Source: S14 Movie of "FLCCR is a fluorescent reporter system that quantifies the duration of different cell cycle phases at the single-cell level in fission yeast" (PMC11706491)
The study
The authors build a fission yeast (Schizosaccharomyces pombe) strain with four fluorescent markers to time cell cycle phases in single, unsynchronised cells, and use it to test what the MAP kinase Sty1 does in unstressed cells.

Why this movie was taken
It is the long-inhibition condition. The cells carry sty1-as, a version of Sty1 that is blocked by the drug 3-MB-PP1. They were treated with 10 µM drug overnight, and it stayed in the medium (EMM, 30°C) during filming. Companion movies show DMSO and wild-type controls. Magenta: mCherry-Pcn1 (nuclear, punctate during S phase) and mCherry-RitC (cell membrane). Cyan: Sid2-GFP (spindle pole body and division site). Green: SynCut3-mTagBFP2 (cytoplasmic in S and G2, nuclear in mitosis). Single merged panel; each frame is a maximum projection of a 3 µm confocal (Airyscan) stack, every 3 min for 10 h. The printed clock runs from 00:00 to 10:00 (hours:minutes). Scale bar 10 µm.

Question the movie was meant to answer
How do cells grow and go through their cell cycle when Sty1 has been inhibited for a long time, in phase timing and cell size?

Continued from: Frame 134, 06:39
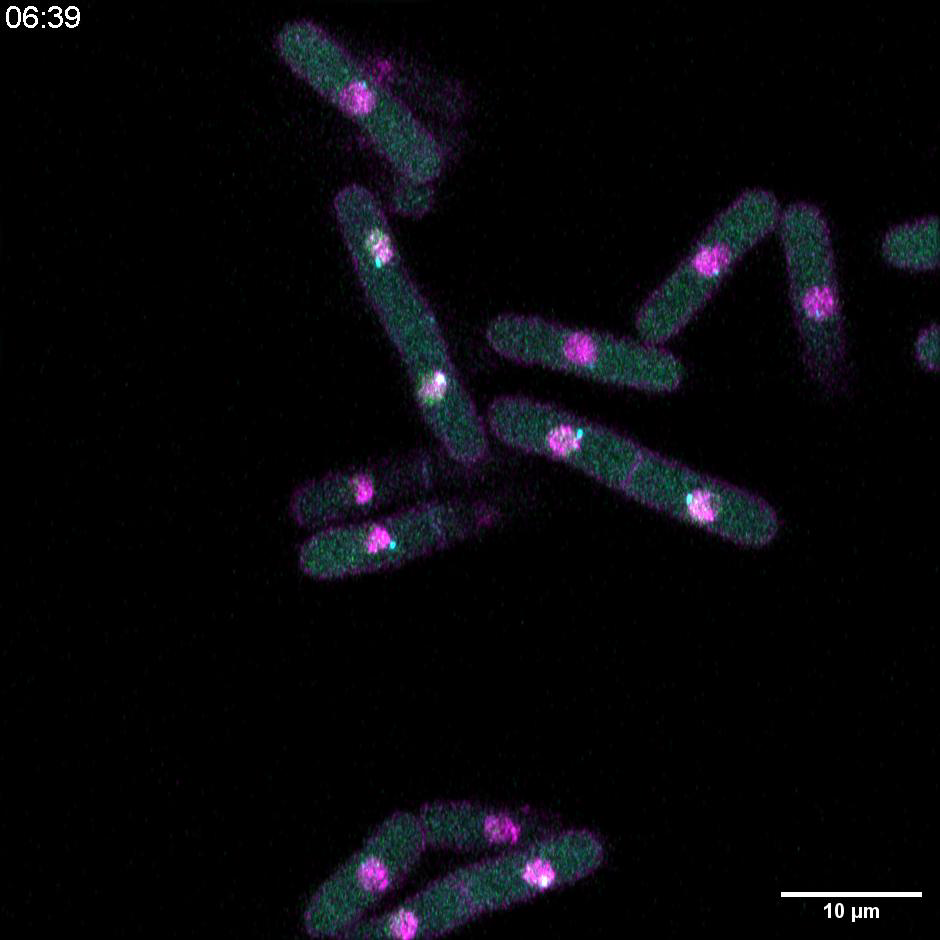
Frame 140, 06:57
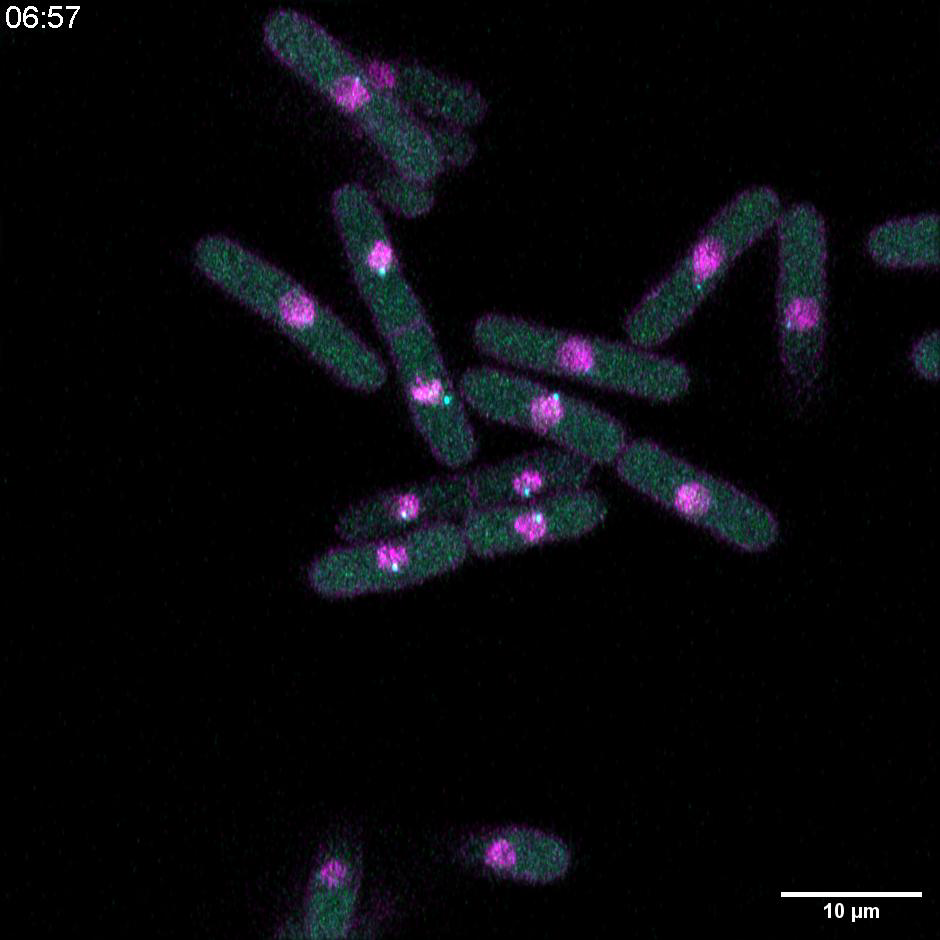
Long-inhibited cells are now completing cytokinesis, still on a short and repeatable schedule. The right-hand sister split by 06:51, about 36 minutes after its nuclei parted, matching earlier divisions. Its daughters are each near 13 µm, together longer than their roughly 22 µm mother, probably because turgor rounds out the freed septal ends and growth has resumed. Their Pcn1 has become more even, suggesting S phase may be ending soon after separation.

The left-hand sister carried Sid2 across its middle by 06:42 while SynCut3 was still nuclear. SynCut3 then left the nuclei and RitC now marks the new membrane. Its length stayed near 21–22 µm while interphase neighbours gained over 1 µm, again supporting a mitotic growth pause.

The tilted pair tipped flat at 06:54, exposing all four daughter nuclei with patchy Pcn1. The lower cell has hinged apart and spans about 21 µm, another large divider; the upper is septated. A 17 µm interphase cell also came into view, while the lowest group tipped out of depth.

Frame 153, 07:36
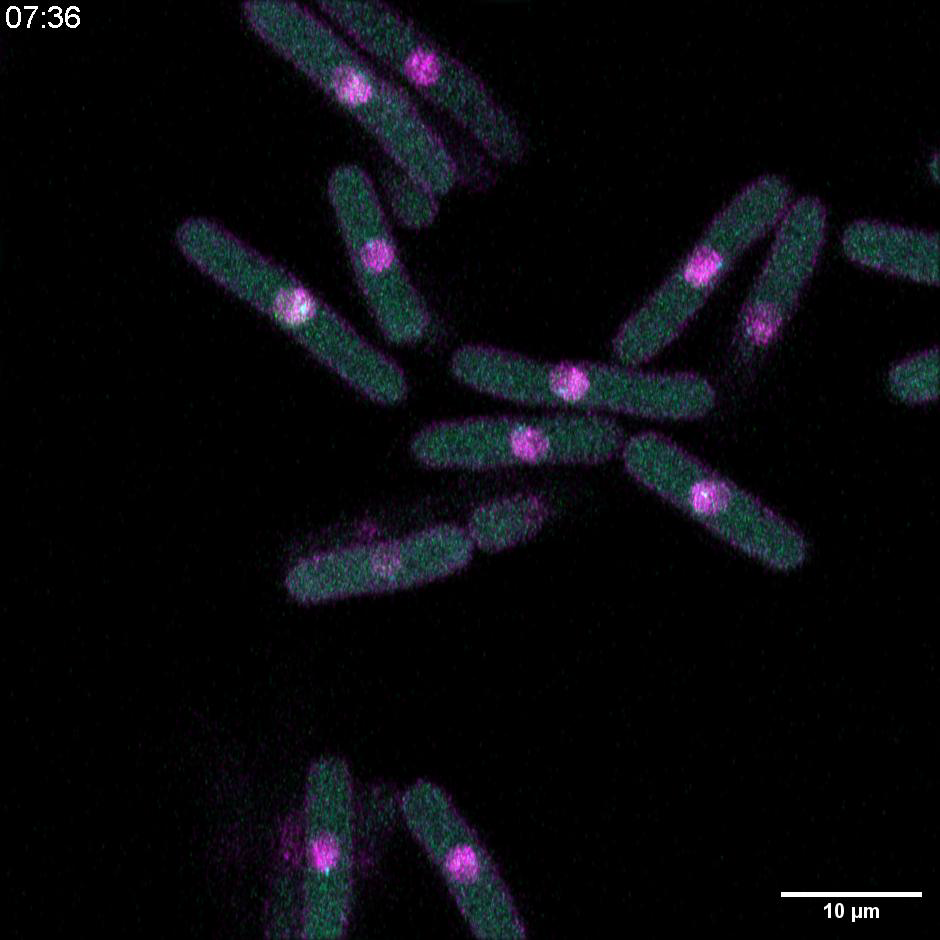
The Sty1-inhibited cells spent this interval mainly in interphase growth, and the longest fully visible one is probably just reaching mitotic commitment. The left-most cell lengthened from about 17 to 20 µm with cytoplasmic SynCut3. SynCut3 has now begun to brighten inside its nucleus, as expected when Cdk1 activity rises. Its cytoplasm is not yet clearly depleted, so entry needs confirming. The upper cell, at least 20 µm and cut off by the field edge, shows a weaker nuclear rise.

The younger cells remain below that size. The two most recent right-hand daughters grew from about 13 to 15 µm and their cousins from 15–16 to 17.5–19 µm, each with one nucleus and cytoplasmic SynCut3.

The left-hand sister from the last mitotic pair separated between 07:03 and 07:09, roughly 40 minutes after nuclear division. Its visible daughter has smoother Pcn1, suggesting S phase has ended, so most of the growth seen here is probably in G2, the phase in which fission yeast normally spends most of its cycle. Two lowest-group cells tipped back into view, each with one nucleus visible.

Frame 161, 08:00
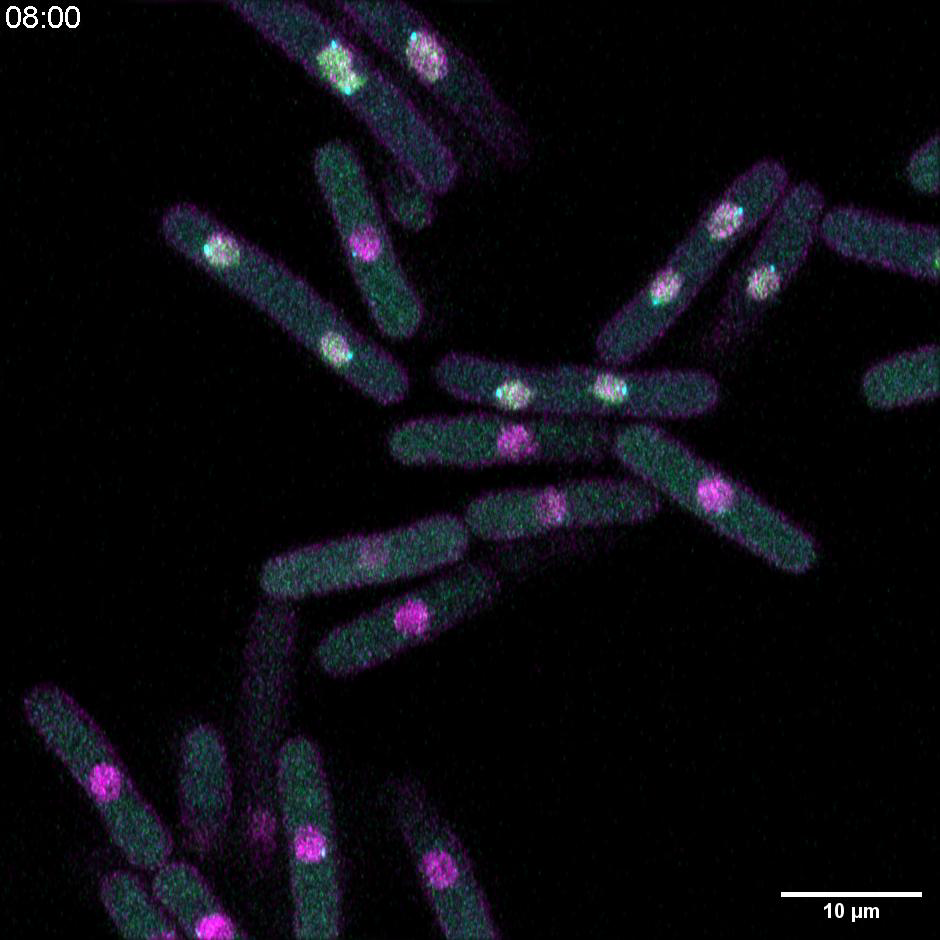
A wave of Sty1-inhibited cells has crossed the mitotic threshold, confirming the commitment suspected in the left-most and upper cells at 07:36. The left-most cell had filled its nucleus with SynCut3 and depleted its cytoplasm by 07:45, stretched that nucleus between Sid2-marked poles at 07:51 and parted it by 07:54, at about 21–22 µm. The centre and right-hand cells imported SynCut3 around 07:42–07:48 and parted their nuclei by 08:00. SynCut3 remains nuclear in all three, so Cdk1 activity is probably still high.

The right-hand cell's tilted neighbour had an elongated nucleus by 07:57 and now shows only one SynCut3-filled nucleus, so it is probably dividing with its other half out of depth. Both upper cells are earlier in mitosis, each with one SynCut3-filled nucleus.

The centre and right-hand cells entered at roughly 18–19 µm and now span 19–20 µm, so the size at commitment varies more than the 20–22 µm examples so far, though it is still large. The centre cell gained most of its length before the spindle elongated, consistent with a mitotic growth pause. Shorter cells, about 15–17 µm, remain in interphase, as do the lowest cells tipping into view.

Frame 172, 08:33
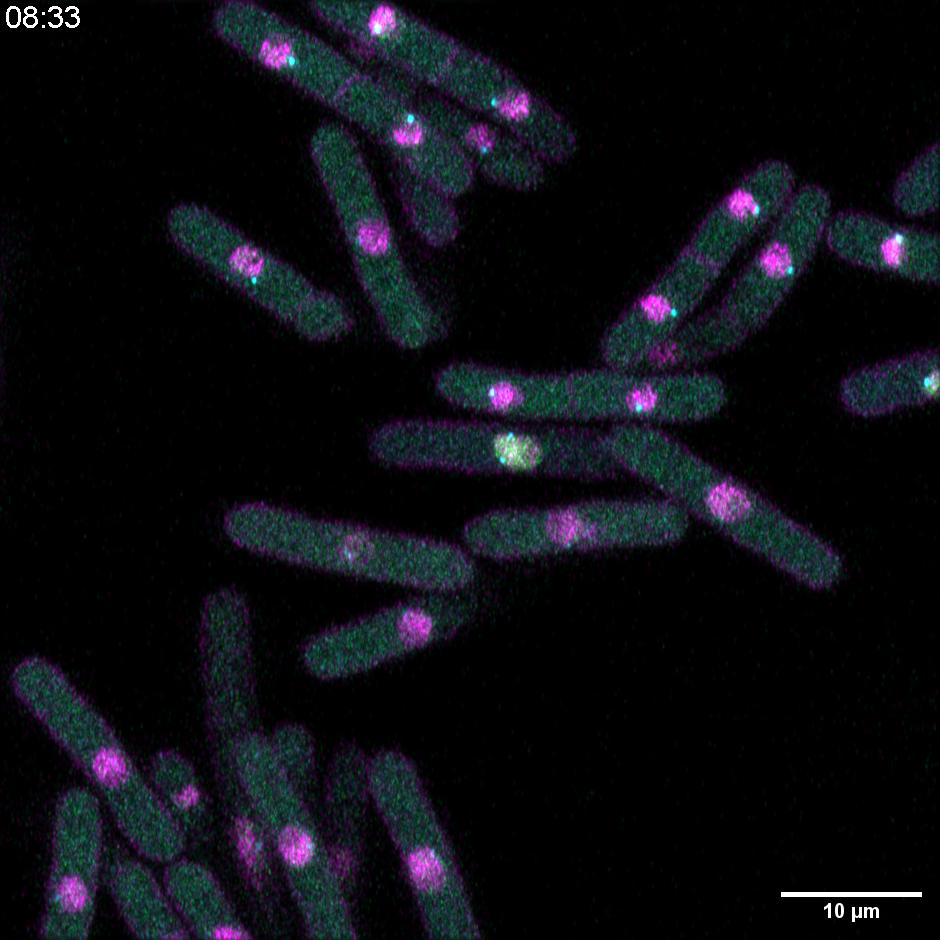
The late dividers have gone from high-Cdk1 mitosis into septation almost together, so Sty1-inhibited cells still pass through mitotic exit quickly. In the centre and right-hand cells, Sid2 spanned the division site by 08:06 while SynCut3 was still in the nuclei. SynCut3 had largely left by 08:18, and Sid2 faded over the next few minutes, leaving RitC on the new membrane. Both upper cells parted their nuclei by 08:06 and are now septated, at about 22 µm. Uneven Pcn1 in many daughter nuclei suggests replication is starting.

The left-most cell probably split between 08:27 and 08:33, about 36 minutes after nuclear separation, because its visible daughter swung abruptly while its sister tipped out of depth.

The cell below the centre divider imported SynCut3 from about 08:21 and now has two Sid2-marked poles on one nucleus. Its visible length is only about 18 µm, a minimum because one end is unclear. The centre divider stayed near 20 µm while interphase neighbours lengthened, although tilt inflates some of those gains.

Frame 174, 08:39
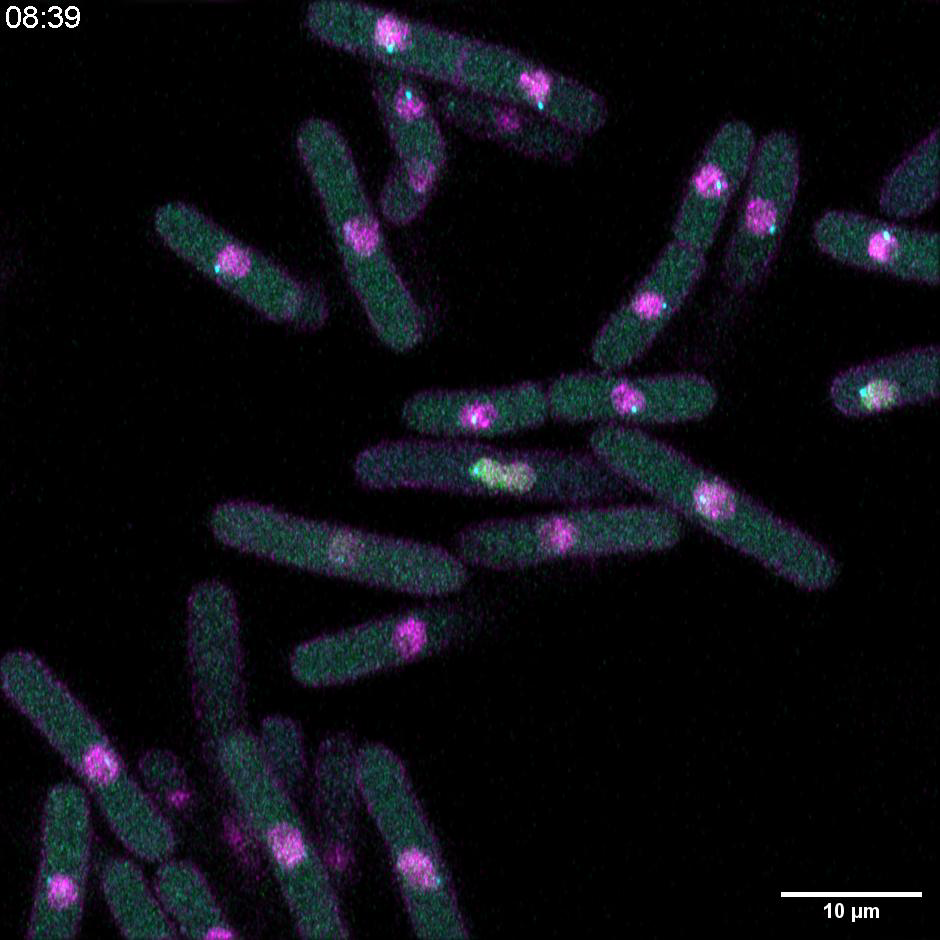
The Sty1-inhibited dividers are now cutting themselves apart, about 36–39 minutes after their nuclei parted, so cytokinesis keeps the same short schedule. The centre pair had hinged apart by 08:36 and the right-hand pair by 08:39, probably as septum digestion let turgor round out the new ends. The centre daughters are only about 10 and 12 µm, against 13 µm for daughters of longer mothers, though tilt may shorten one. Their Pcn1 is still uneven, so S phase may not be finished. One upper cell probably also split, because one daughter abruptly left the imaged depth; the other upper cell remains septated.

The cell below the centre pair has begun anaphase: its single round nucleus of 08:36 is now stretched to about 4–5 µm, still full of SynCut3, some 18 minutes after import began. At the right edge, a SynCut3-filled nucleus moved about 2–3 µm toward its cell tip with Sid2 leading, consistent with spindle elongation, its partner lying out of field.

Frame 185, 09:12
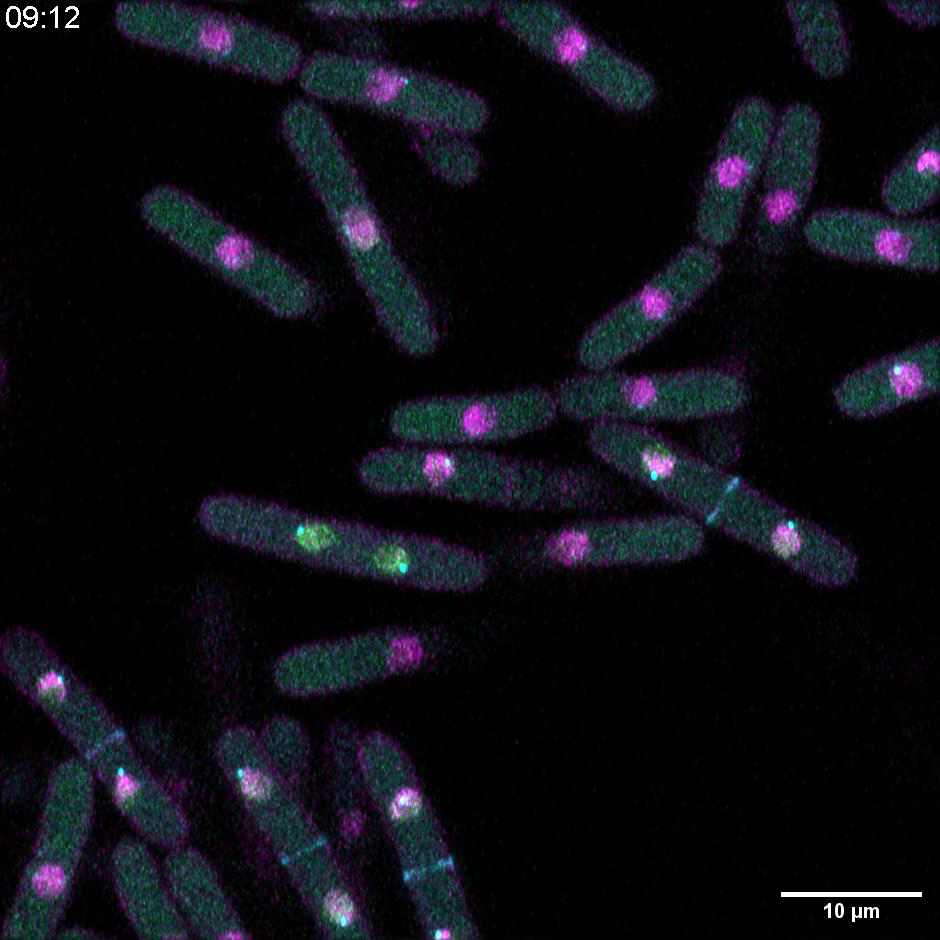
Another near-synchronous set of Sty1-inhibited cells has committed to mitosis at large size. The cell below and right of the centre pair and two lowest-group cells had imported SynCut3 by 08:51, parted their nuclei by 09:00 and now carry Sid2 across the middle with SynCut3 still partly nuclear. The lowest-group cell between them is about 6 minutes behind at nuclear separation. The left-hand cell imported later, around 08:54, at roughly 20 µm, and has just parted its nuclei at 21 µm. Its Pcn1 was already dim in interphase, probably a cell-to-cell expression difference, yet it divides at the usual pace.

The earlier anaphase cell parted its nuclei by 08:45, had Sid2 at its division site by 08:51 and is now septated. The upper-left interphase cell grew from about 18 to 20 µm and now shows slight nuclear SynCut3, possibly early commitment.

The recent centre daughters have reached about 12 and 13 µm with smoother Pcn1. S phase has probably ended soon after separation, so most of their growth before the next mitosis should fall in G2.

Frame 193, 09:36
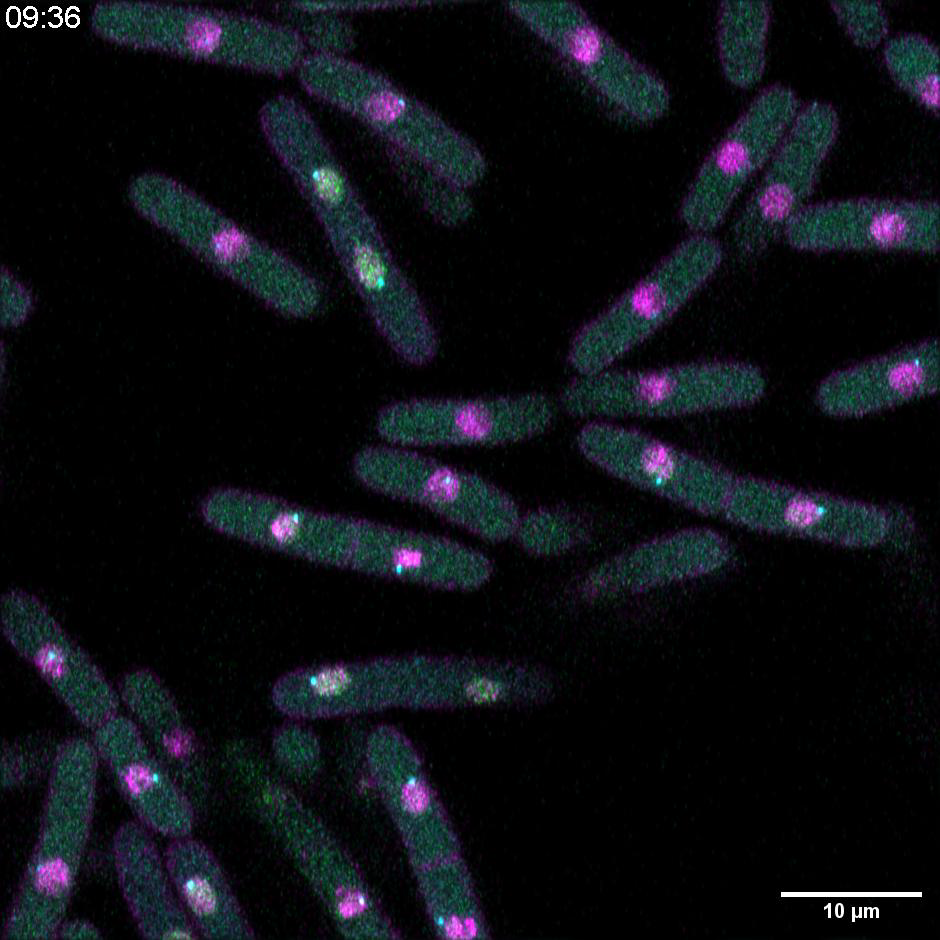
Two more Sty1-inhibited cells have gone from commitment to nuclear separation. In the upper-left cell, the slight nuclear SynCut3 of 09:12 was genuine early entry: by 09:24 the reporter filled the nucleus and had left the cytoplasm, by 09:33 the nucleus was stretching, and by 09:36 it had parted at about 22 µm. The cell below the left-hand divider imported SynCut3 by 09:21 and parted its nuclei by 09:30. With one end out of depth, its 19–20 µm is a minimum. SynCut3 remains nuclear in both, so Cdk1 activity has probably not fully fallen. One cropped lowest-group cell has also filled its nucleus.

The left-hand cell had Sid2 at its division site by 09:18; by 09:36 SynCut3 is cytoplasmic and RitC marks the septum. It stayed near 21 µm while an interphase neighbour gained about 1 µm, consistent with a mitotic growth pause. The cell below the centre pair split by about 09:18–09:21, and the one below and right of that pair bent at 09:36, each roughly 33–36 minutes after nuclear separation, suggesting septum cleavage. Cytokinesis still looks undelayed.

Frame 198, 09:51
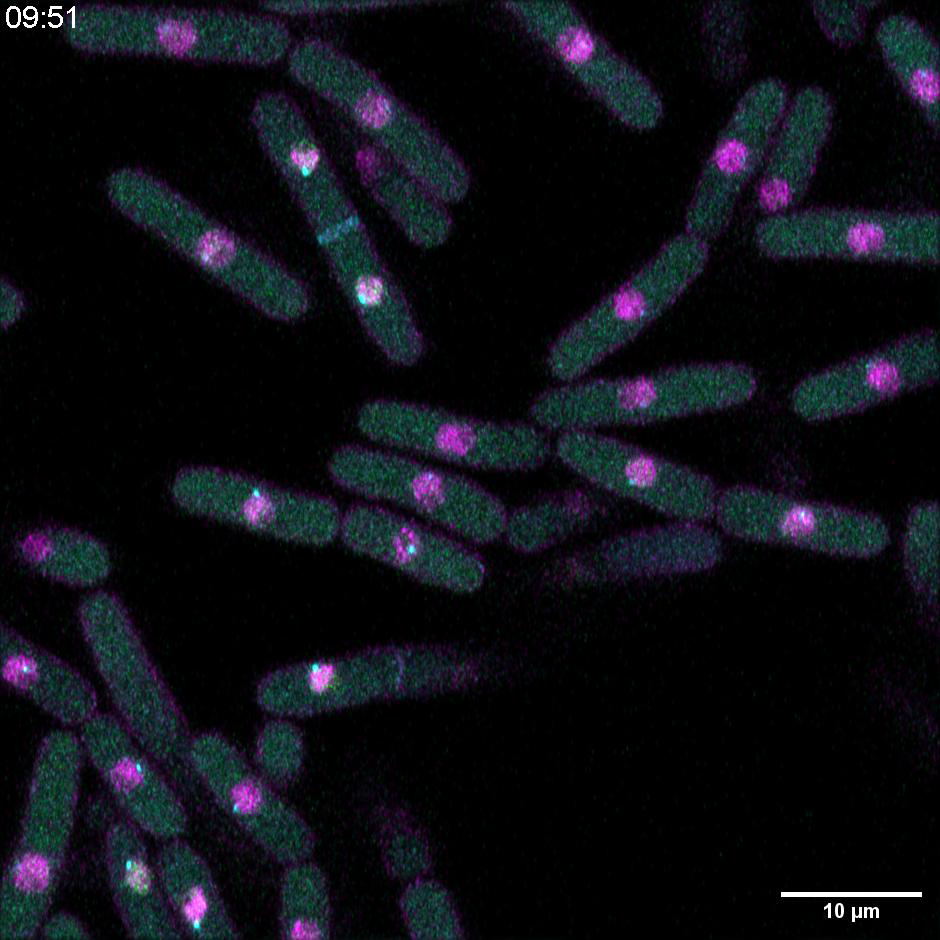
The two cells that had just parted their nuclei have moved from mitosis into septation, still without delay under long Sty1 inhibition. Sid2 had reached both division sites by 09:42, while SynCut3 was still nuclear. By 09:51 most SynCut3 has returned to the cytoplasm, consistent with falling Cdk1 activity. The upper cell stayed near 22 µm, while the interphase cell to its left grew from about 17 to 18 µm, again fitting a mitotic growth pause.

Older dividers cut apart: the pair below and right of the centre by 09:39, and the left-hand pair between 09:45 and 09:48, about 36–39 minutes after nuclear separation. Their daughters are roughly 11–13 µm. One left-hand daughter still has clear Pcn1 foci after separation, so S phase can outlast cytokinesis slightly, and most of the long interphase that follows is probably G2.

The tilted cell below the centre has lost cytoplasmic SynCut3 and may be entering mitosis, though its nucleus is out of depth.

